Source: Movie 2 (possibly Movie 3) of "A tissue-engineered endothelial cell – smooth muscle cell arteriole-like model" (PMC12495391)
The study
The authors build a perfusable tube, about 150 µm in diameter, in a collagen I gel. They seed human brain vascular smooth muscle cells and then GFP-expressing human umbilical vein endothelial cells (HUVECs) inside it, and test its structure, barrier, response to flow and cell adhesion.

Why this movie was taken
It belongs to a set of eight in which vessels in uncrosslinked or genipin-crosslinked gels receive sinusoidal flow at 1 Hz, with mean wall shear stress 20 dyne/cm² and peak-to-peak amplitude 5, 10, 15 or 20 dyne/cm². From the numbering, this is probably an uncrosslinked gel at 10 (possibly 15) dyne/cm²; the file does not state it. Phase contrast, one panel, 10× objective, mid-plane of the vessel, which runs horizontally with gel above and below. No fluorescent marker is shown. Recorded at 10 frames per second; the printed clock runs from 00:00 to 00:04, apparently seconds. About half of the frames are repeats. The blue and green grid is a fixed overlay; its small scale label is not legible.

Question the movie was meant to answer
Does the vessel's diameter change under pulsatile flow, and if so, by how much and with what timing?

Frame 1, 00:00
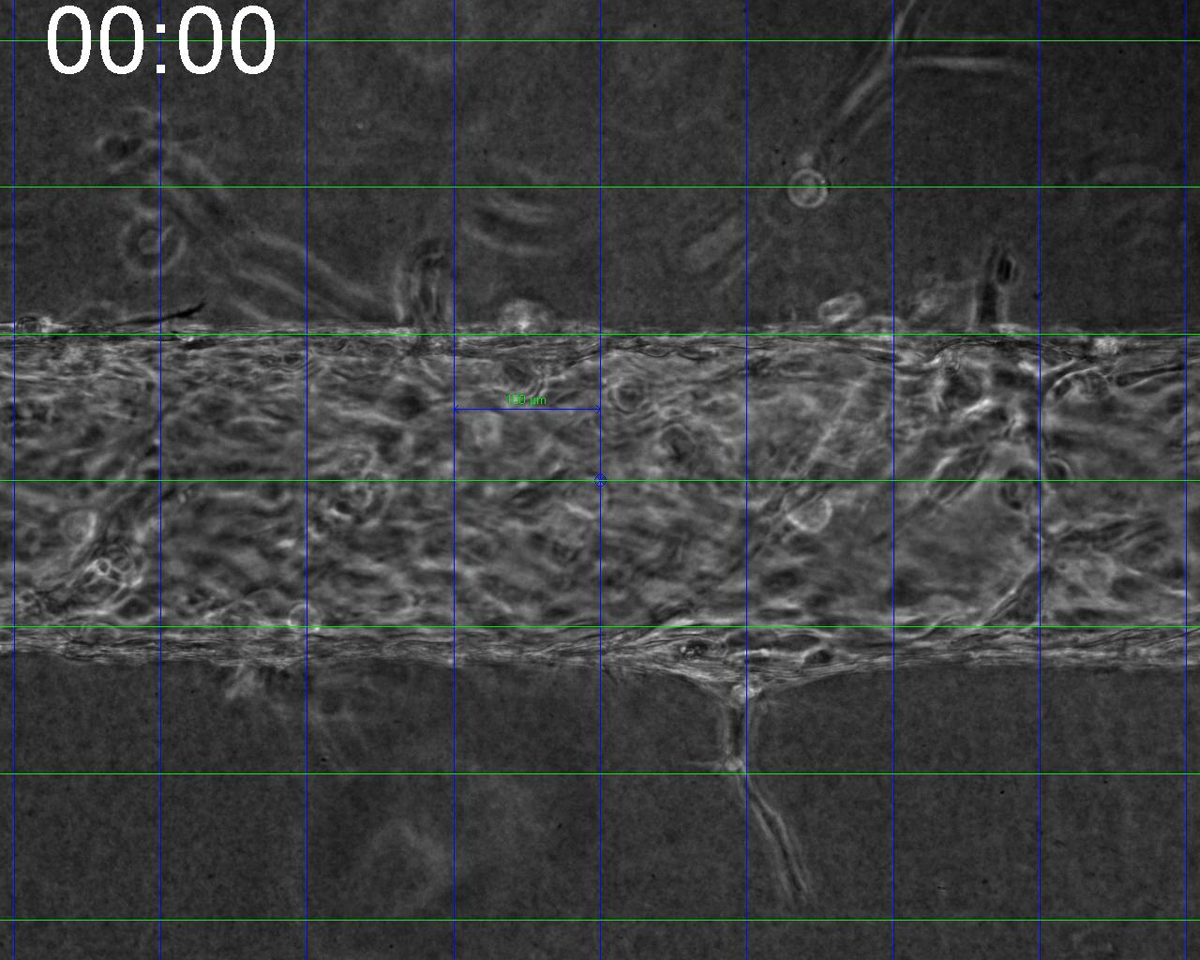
This is an engineered arteriole: a tube of human brain vascular smooth muscle cells lined by HUVECs and embedded in collagen I. In a native arteriole, the endothelium senses shear and signals to the muscle, for example through nitric oxide, while the muscle sets tone and shares the pressure load with the matrix. Here, sinusoidal flow at 1 Hz should vary both shear and pressure. The test is whether the wall distends and recoils with each beat. Any change within a cycle would probably be passive and elastic. In mouse brain arterioles, even direct optogenetic activation of mural cells starts constriction only after about 0.27 s and takes about 0.6 s to reach a quarter of its peak (PMC9481242), too slow to follow a one-second cycle closely.

At the start the tube is open and straight, and its cell layer looks nearly continuous. At the mid-plane, elongated cells stack along both edges as thin, fibrous walls, while cells on the curved surface show as dense texture across the tube. Phase contrast alone cannot separate endothelium from muscle. Some cells have left the wall and entered the gel as slender, branching processes. At the base of the lower one, the wall is drawn outward into a tent, which suggests traction on the collagen and a locally uneven wall. One frame cannot show pulsation or its phase, so these edges are the reference for later diameters.

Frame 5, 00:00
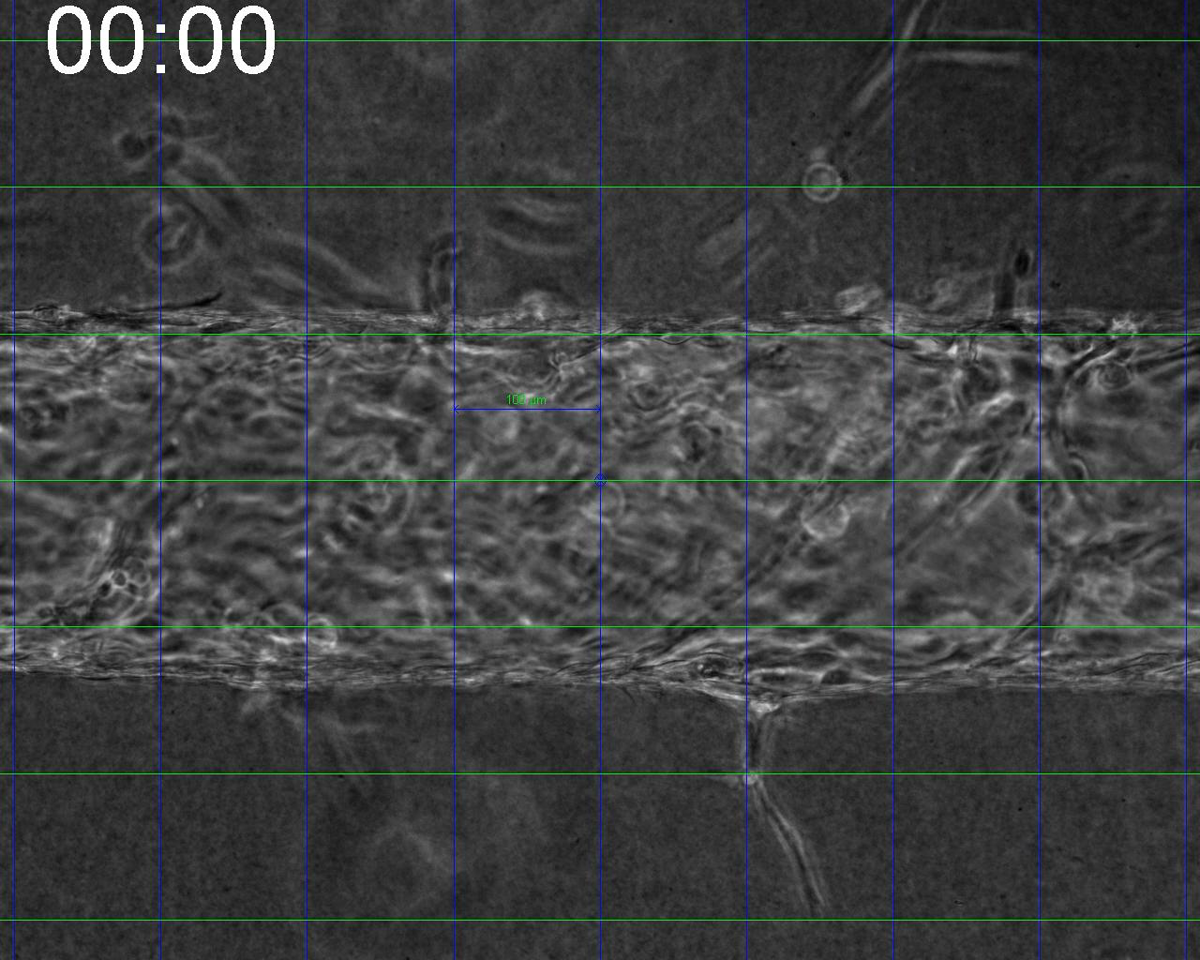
The engineered arteriole has begun to distend: the two walls move apart and the tube widens by roughly a tenth. Its edges barely moved at first, then moved outward quickly, as expected if the recording began near the trough of a pressure cycle. At ten frames per second, nearly all of this rise falls within about 0.2 s.

The surrounding collagen stretches with the vessel. Cells embedded in the gel on both sides shift away from the tube, and the lower branching process moves less toward its tip than at its base, so displacement fades with distance. This favours real distension over a focus artefact. Rising luminal pressure is probably loading the wall and soft gel elastically; smooth muscle relaxation would be too slow to explain it. The lower wall moves about twice as far as the upper. The tent flattens somewhat as the neighbouring wall moves out farther than the anchored base.

Vessel and gel cells also slide together along the tube axis, probably as bulk motion of the gel or device, which does not itself alter diameter. Recoil has yet to be seen.

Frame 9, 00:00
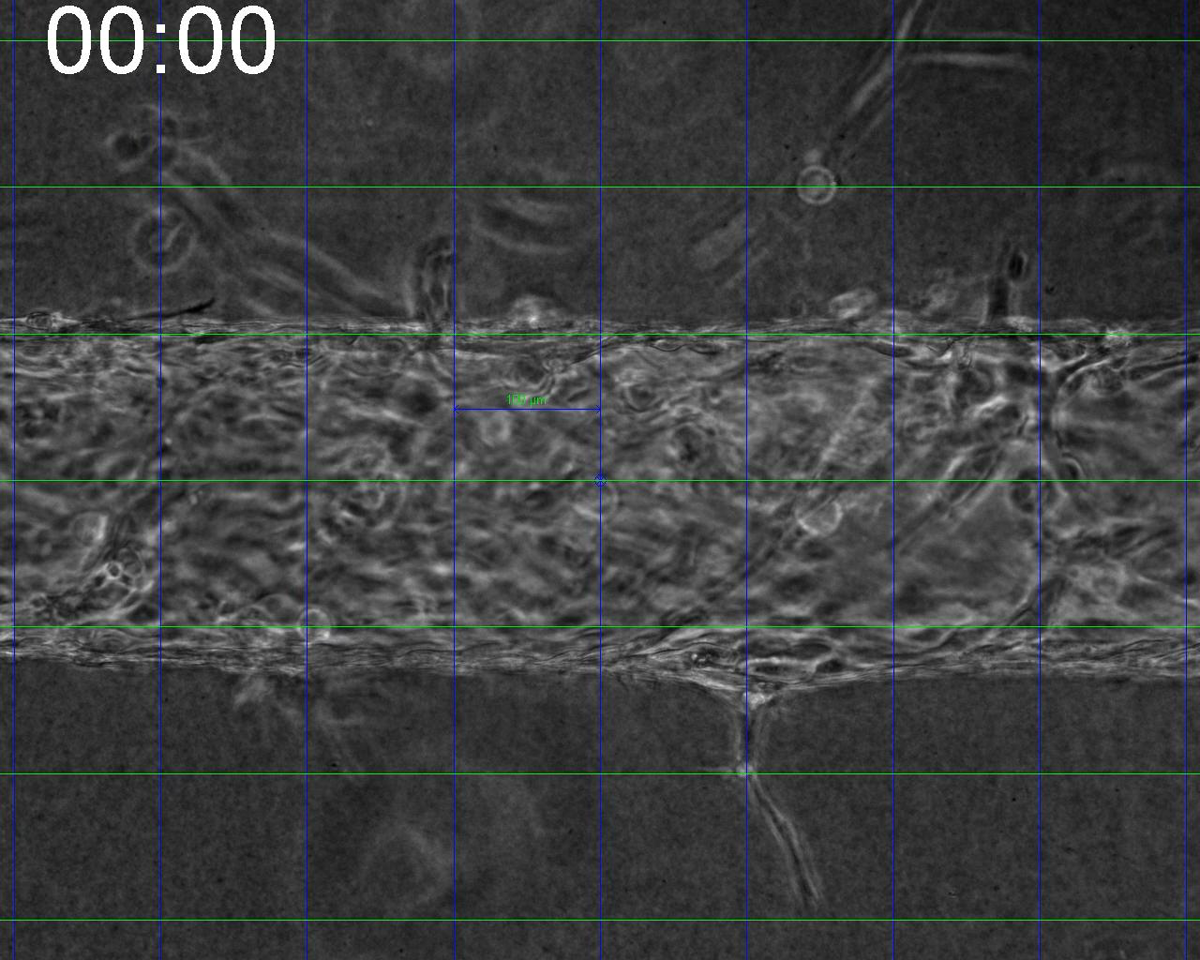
The arteriole passes its widest point and begins to recoil. The tube first widens a little more, to about 13% above its starting diameter, then both walls move inward and narrow it by about 7% from that peak. This undoes somewhat more than half of the first distension. The lower wall travels about twice as far as the upper one, either because the gel yields unevenly or because the whole vessel also shifts slightly sideways.

Gel cells on both sides are drawn back toward the tube, and the lower branching process moves slightly more at its base than at its tip, so the collagen returns with the wall. This reversal within the beat supports elastic recoil as luminal pressure falls. Smooth muscle contraction would probably be too slow, although resting tone may still contribute to wall stiffness.

Vessel and gel cells slide farther along the axis before this motion also reverses, carrying them back together. The earlier bulk motion therefore looks pulse-linked rather than steady drift, probably because changing pressure or drag pulls on the gel. Recoil is incomplete, so full return to the starting diameter is still untested.

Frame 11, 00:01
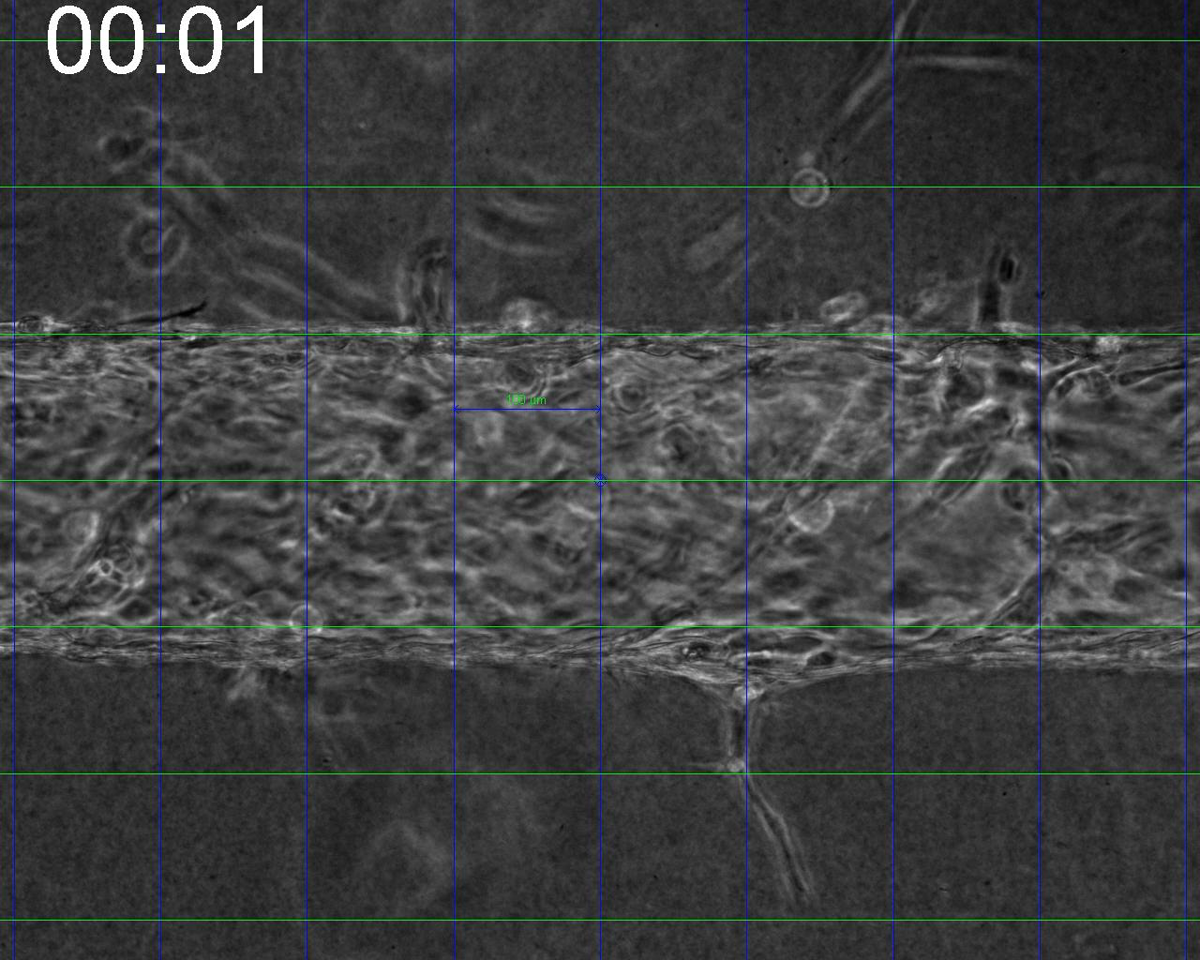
The arteriole continues its recoil and is probably near the end of its first beat. Both walls move inward, narrowing the tube by a further 4% or so. Added to the earlier recoil, this cancels most of the roughly 13% distension, with no large residual widening evident. Wall and collagen therefore seem to store and return strain mostly elastically, though a small viscous lag cannot be excluded.

Recoil is near completion as the clock turns to 00:01, which fits a cycle of about one second that began near a trough. Pressure is not shown, so any lag behind flow remains open.

Gel cells again follow the wall, and vessel and gel slide further back along the axis, mostly early in the interval before slowing. This slowing suggests that the pressure or drag moving the gel is levelling off. The cells keep their shapes and attachments, so nothing here requires active contraction or remodelling of the wall.

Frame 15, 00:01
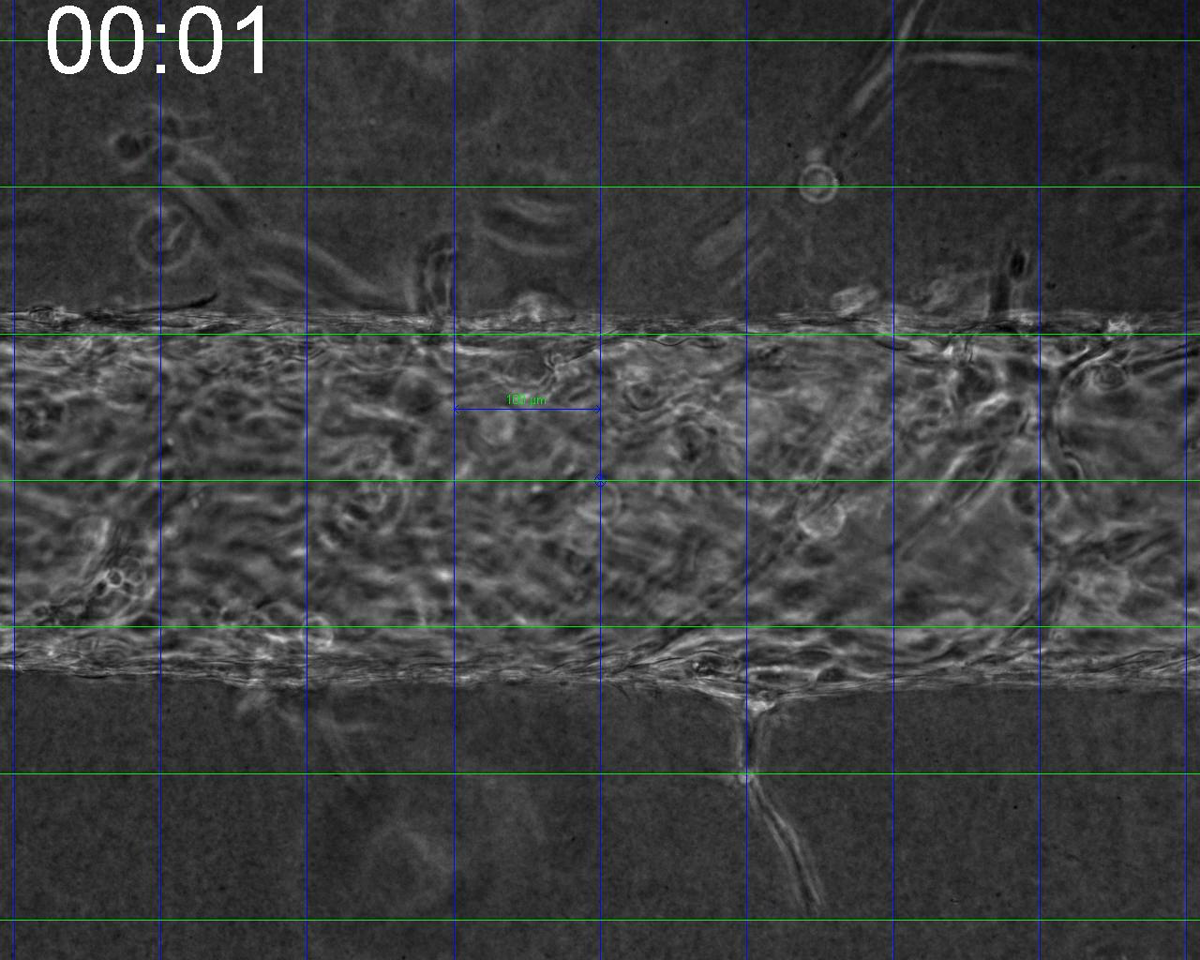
The arteriole passes through its pressure trough and begins a second distension. It first narrows by about 3% more while sliding farther back along its axis, then reverses. Both walls then move outward rapidly, widening the tube by roughly 12% from this trough within about 0.2 s. This repeat makes a one-off disturbance less likely and strengthens the case for passive loading of wall and collagen by each pressure pulse.

The lower wall again moves about twice as far as the upper one, so the asymmetry recurs, still from uneven gel compliance or a sideways shift of the whole vessel. Cells in the gel move outward less than the nearest wall, and the tent flattens again as its base lags the wall beside it, consistent with a local tether. The axial slide also resumes its forward direction, confirming that it is pulse-linked.

The rise has not yet been seen to end, and without a flow trace lag behind flow remains unresolved. Nothing here requires active muscle contraction or relaxation.

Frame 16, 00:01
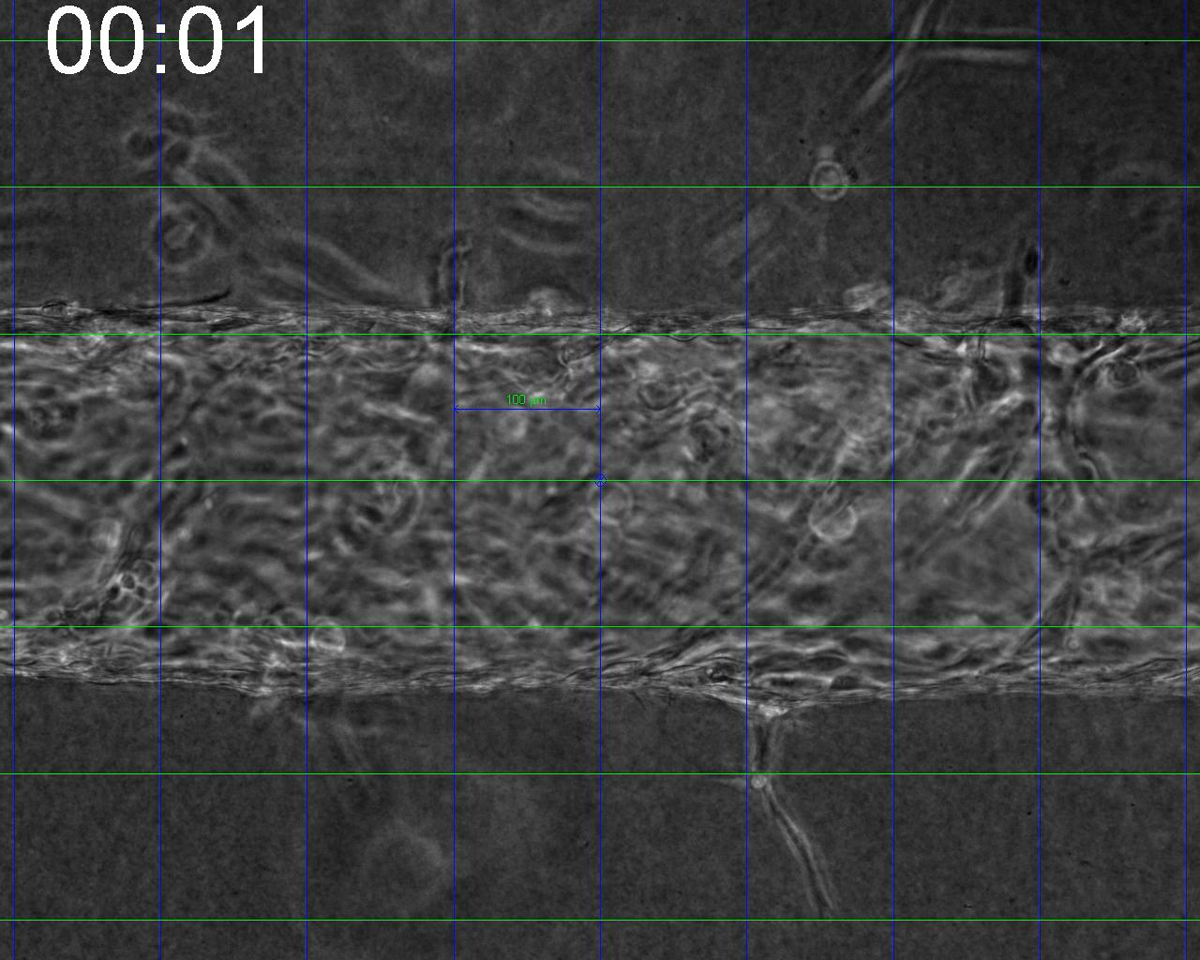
The arteriole is still filling at the end of this interval, wider by another 3–4%, so the second distension had not reached its maximum in the previous frame. The gain is smaller than in the preceding tenths of a second, as expected when luminal pressure nears its maximum. From its trough the tube has now widened by about 16%. The lower wall still moves more than twice as far as the upper, so the asymmetry persists late in filling. A brief peak between the two frames cannot be ruled out.

Vessel and gel cells also slide farther forward along the axis, by more than either wall moves outward. Cells on both sides of the tube, and the whole lower branching process, shift by broadly similar distances, so this is probably mostly translation of gel and vessel together rather than axial stretching of the wall. The cells keep their shapes and contacts, consistent with passive loading; active muscle relaxation is not needed.

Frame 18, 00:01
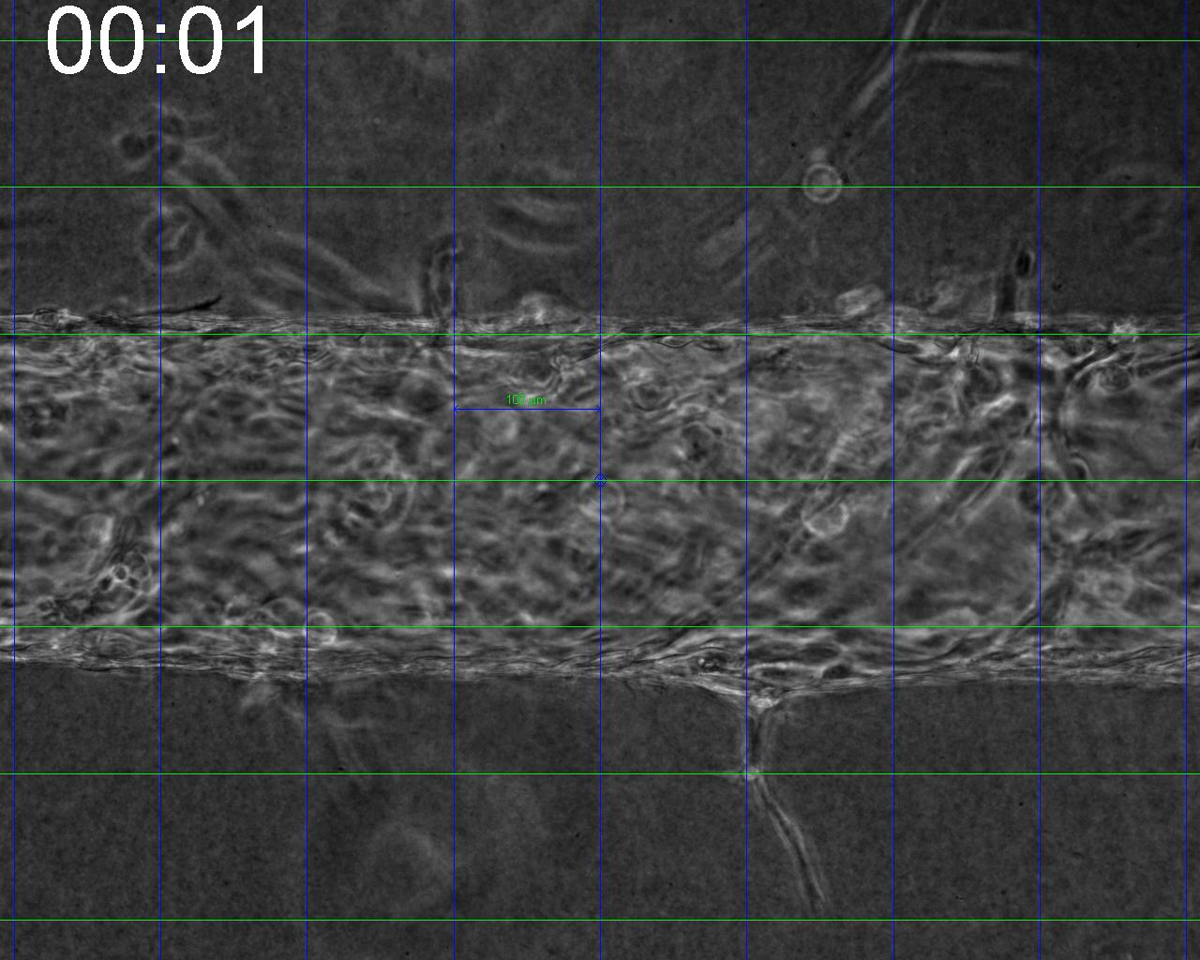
The arteriole has turned from its second distension into recoil. Both walls move inward, narrowing the tube by roughly 5–6%, so falling luminal pressure is probably letting the stretched wall and collagen spring back. The previous frame therefore lay near the second peak, although a slightly wider moment just afterward cannot be excluded.

The lower wall again travels more than twice as far as the upper. Cells in the gel above follow their wall by a quarter to a half of its movement, while the lower branching process follows by rather more than half of its wall's, fading little along its length. The gels above and below move in opposite directions, each toward the tube. A sideways slide of the whole gel would carry both the same way, so the asymmetry more probably reflects gel that yields more on the lower side.

The axial slide reverses too, and cells toward the two ends of the tube move back by similar amounts, within about a tenth. Bulk translation therefore still accounts for most of it. Nothing requires active contraction.

